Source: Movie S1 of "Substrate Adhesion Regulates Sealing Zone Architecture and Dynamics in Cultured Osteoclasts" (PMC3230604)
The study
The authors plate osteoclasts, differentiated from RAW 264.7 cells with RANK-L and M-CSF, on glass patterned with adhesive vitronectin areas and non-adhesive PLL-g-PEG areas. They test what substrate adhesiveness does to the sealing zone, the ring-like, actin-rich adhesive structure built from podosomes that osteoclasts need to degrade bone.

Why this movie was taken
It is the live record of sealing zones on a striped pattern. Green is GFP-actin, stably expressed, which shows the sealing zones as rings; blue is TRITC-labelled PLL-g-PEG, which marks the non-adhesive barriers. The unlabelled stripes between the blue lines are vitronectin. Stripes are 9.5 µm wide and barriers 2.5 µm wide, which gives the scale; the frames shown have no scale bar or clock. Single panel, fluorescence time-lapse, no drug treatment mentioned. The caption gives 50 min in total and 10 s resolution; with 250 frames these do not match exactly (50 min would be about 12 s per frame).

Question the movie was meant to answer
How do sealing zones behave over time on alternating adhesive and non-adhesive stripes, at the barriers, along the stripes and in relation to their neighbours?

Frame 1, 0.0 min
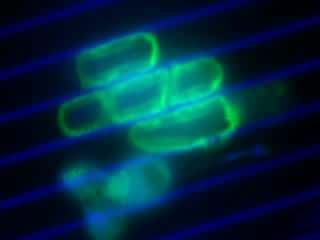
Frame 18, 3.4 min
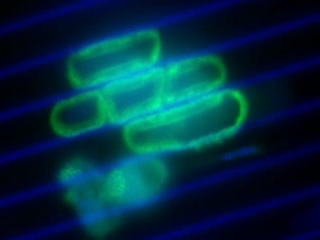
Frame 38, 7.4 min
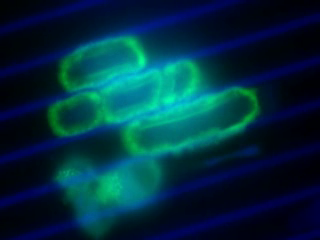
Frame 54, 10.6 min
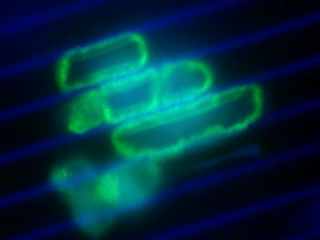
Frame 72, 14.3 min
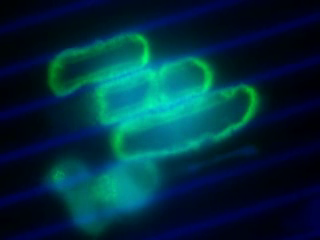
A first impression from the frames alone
The middle ring's two borders persist as boundaries after the belts that made them have gone. Seen: the borders with the left and right rings stay within about 2-3 µm while outer ends move much further. A thin actin-poor line separates the abutting belts (for example 29.7 min). After the middle ring fails, the right ring re-forms beyond a dark gap at nearly the same border (42.2-42.8 min) and does not enter the vacated site by 50.0 min. The diffuse signal also steps down at the left border, where the left site is dimmer (48.4-50.0 min). A belt-only explanation should fail once one belt is lost. Inference: these may be plasma-membrane contacts between separate osteoclasts, or a stable internal partition. If so, fusion versus non-fusion could depend on cell identity, since the lower stripe's rings do fuse.

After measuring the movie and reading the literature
Osteoclast rings keep borders after neighbours vanish
In one cluster of osteoclast actin rings sharing a sticky stripe, a ring stayed at the same border for 3 to 4 minutes after its neighbour had gone in all three clean cases, so pressure from the neighbouring ring is not what holds the line; what does hold it was not tested.

What cannot be tested comes first: the movie has no membrane marker or bleaching and shows one cluster, so the cause of the borders is open.

Three sealing zones share the middle vitronectin stripe. Their outer ends grow and collapse by 15 µm or more, while the two places where they meet stay about 18 µm apart. While two belts press together this needs no special explanation. The useful moments are those when one ring is missing.

I re-ran that test with search windows wide enough to catch an invading belt. Three windows are clean. The middle ring held its left border for 3.0 min without the left ring (16/16 frames). After the middle ring failed, the left ring held for 4.4 min (23/23 frames) and the re-formed right ring for the last 3.4 min (18/18 frames). Free ends move at about 1.4-2 µm/min, so 4-6 µm of advance was possible. Thus 3 of 3 clean windows held, and belt contact alone is not enough.

Other windows are weaker. The right ring's absence at 110-118 lasted only 1.6 min, so the middle ring's right side is barely tested. Four more windows contain remnants, a re-forming ring or a broken ring, with some peaks beyond the line. Belts also retreat from the borders, the left ring by about 12 µm in frames 158-168. The borders are lines not crossed, rather than immobile belts.

The simplest cause is an edge between adjoining cells (about 45%). The paper reports arrest at cell edges and neighbouring cells (Fig 4d), and mature osteoclasts can touch for hours without fusing. Against this, the dark gap at the right border does not last, the diffuse step is clear only on the left, and the paper's counts imply many rings per cell. The left site's GFP rises as other belts shrink and falls as they return, negative in four of four stretches, hinting at a shared actin pool. One cell with lasting ring territories therefore remains possible (about 30%). A substrate defect was not seen, but bleed-through weakens that check.

All figures of the paper were opened. It reports that only 34% of same-stripe pairs fuse and shows abutting rings, but no border outliving one of its rings; my searches found none either. What is new is small: one cluster in which the stop line survives loss of one partner. A membrane dye or mosaic colours would decide between the explanations.

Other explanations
1. One cell with a stable internal partition or remembered ring territories (about 30%). For: the GFP anticorrelation, no lasting right-hand gap, many rings per cell in the paper. Against: no known structure; lower-stripe rings re-enter vacated ground and merge.
2. Vacated ground is temporarily refractory or poorly covered by cell (about 13%). For: the top site never rebuilt a ring after about frame 120. Against: lower stripe re-entered within minutes; a faint footprint remains on the empty left site; new left and right rings grew there.
3. Local non-adhesive defect across the stripe (about 8%). Against: no blue ridge at either border after subtracting bleed-through, a weak test under the bright cell; drift along the stripe is not excluded.
4. Contact with the opposite belt alone (about 4%). Contradicted by 3 of 3 clean windows.

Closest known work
Nearest: PMC3230604 (source, opened). Same: sealing-zone expansion arrested by a neighbouring ring or cell, and most same-stripe pairs unfused. Differs: fixed images with both partners present. Left as new: that the stop line is not crossed for 3-4 min after one partner is lost (3 of 3 windows, one cluster).
PMC8182410 (opened, passages): mature wild-type osteoclasts in contact for 660 min without fusing, with peripheral podosome belts. Differs: large whole cells, unpatterned; loss of one belt was not described in the passages read.
PMC5550915 (opened, passages): one osteoclast often has several podosome rings; belts become a zipper-like structure at contacts that fuse. Differs: concerns fusing contacts.
PMC5979552 (opened, passages): review, actin assemblies fuse and split; no fixed border in the passages read.
Other hits were seen as abstracts only.

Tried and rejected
Counting four or more held borders: after the wide-window re-test only three windows are clean; 173-188, 110-118, 196-205, 212-220 and 229-250 are partial, short or contaminated. Narrow search windows were replaced because they limit the answer. Drift along the stripe from debris or barrier texture: inconsistent. GFP mass balance to prove closed cells: the top site loses 513 to 269 units with no matching gain. Circular-shift null for the anticorrelation (0 of 210 as negative): too lenient for slow series. Dark line as a membrane marker: not persistent.

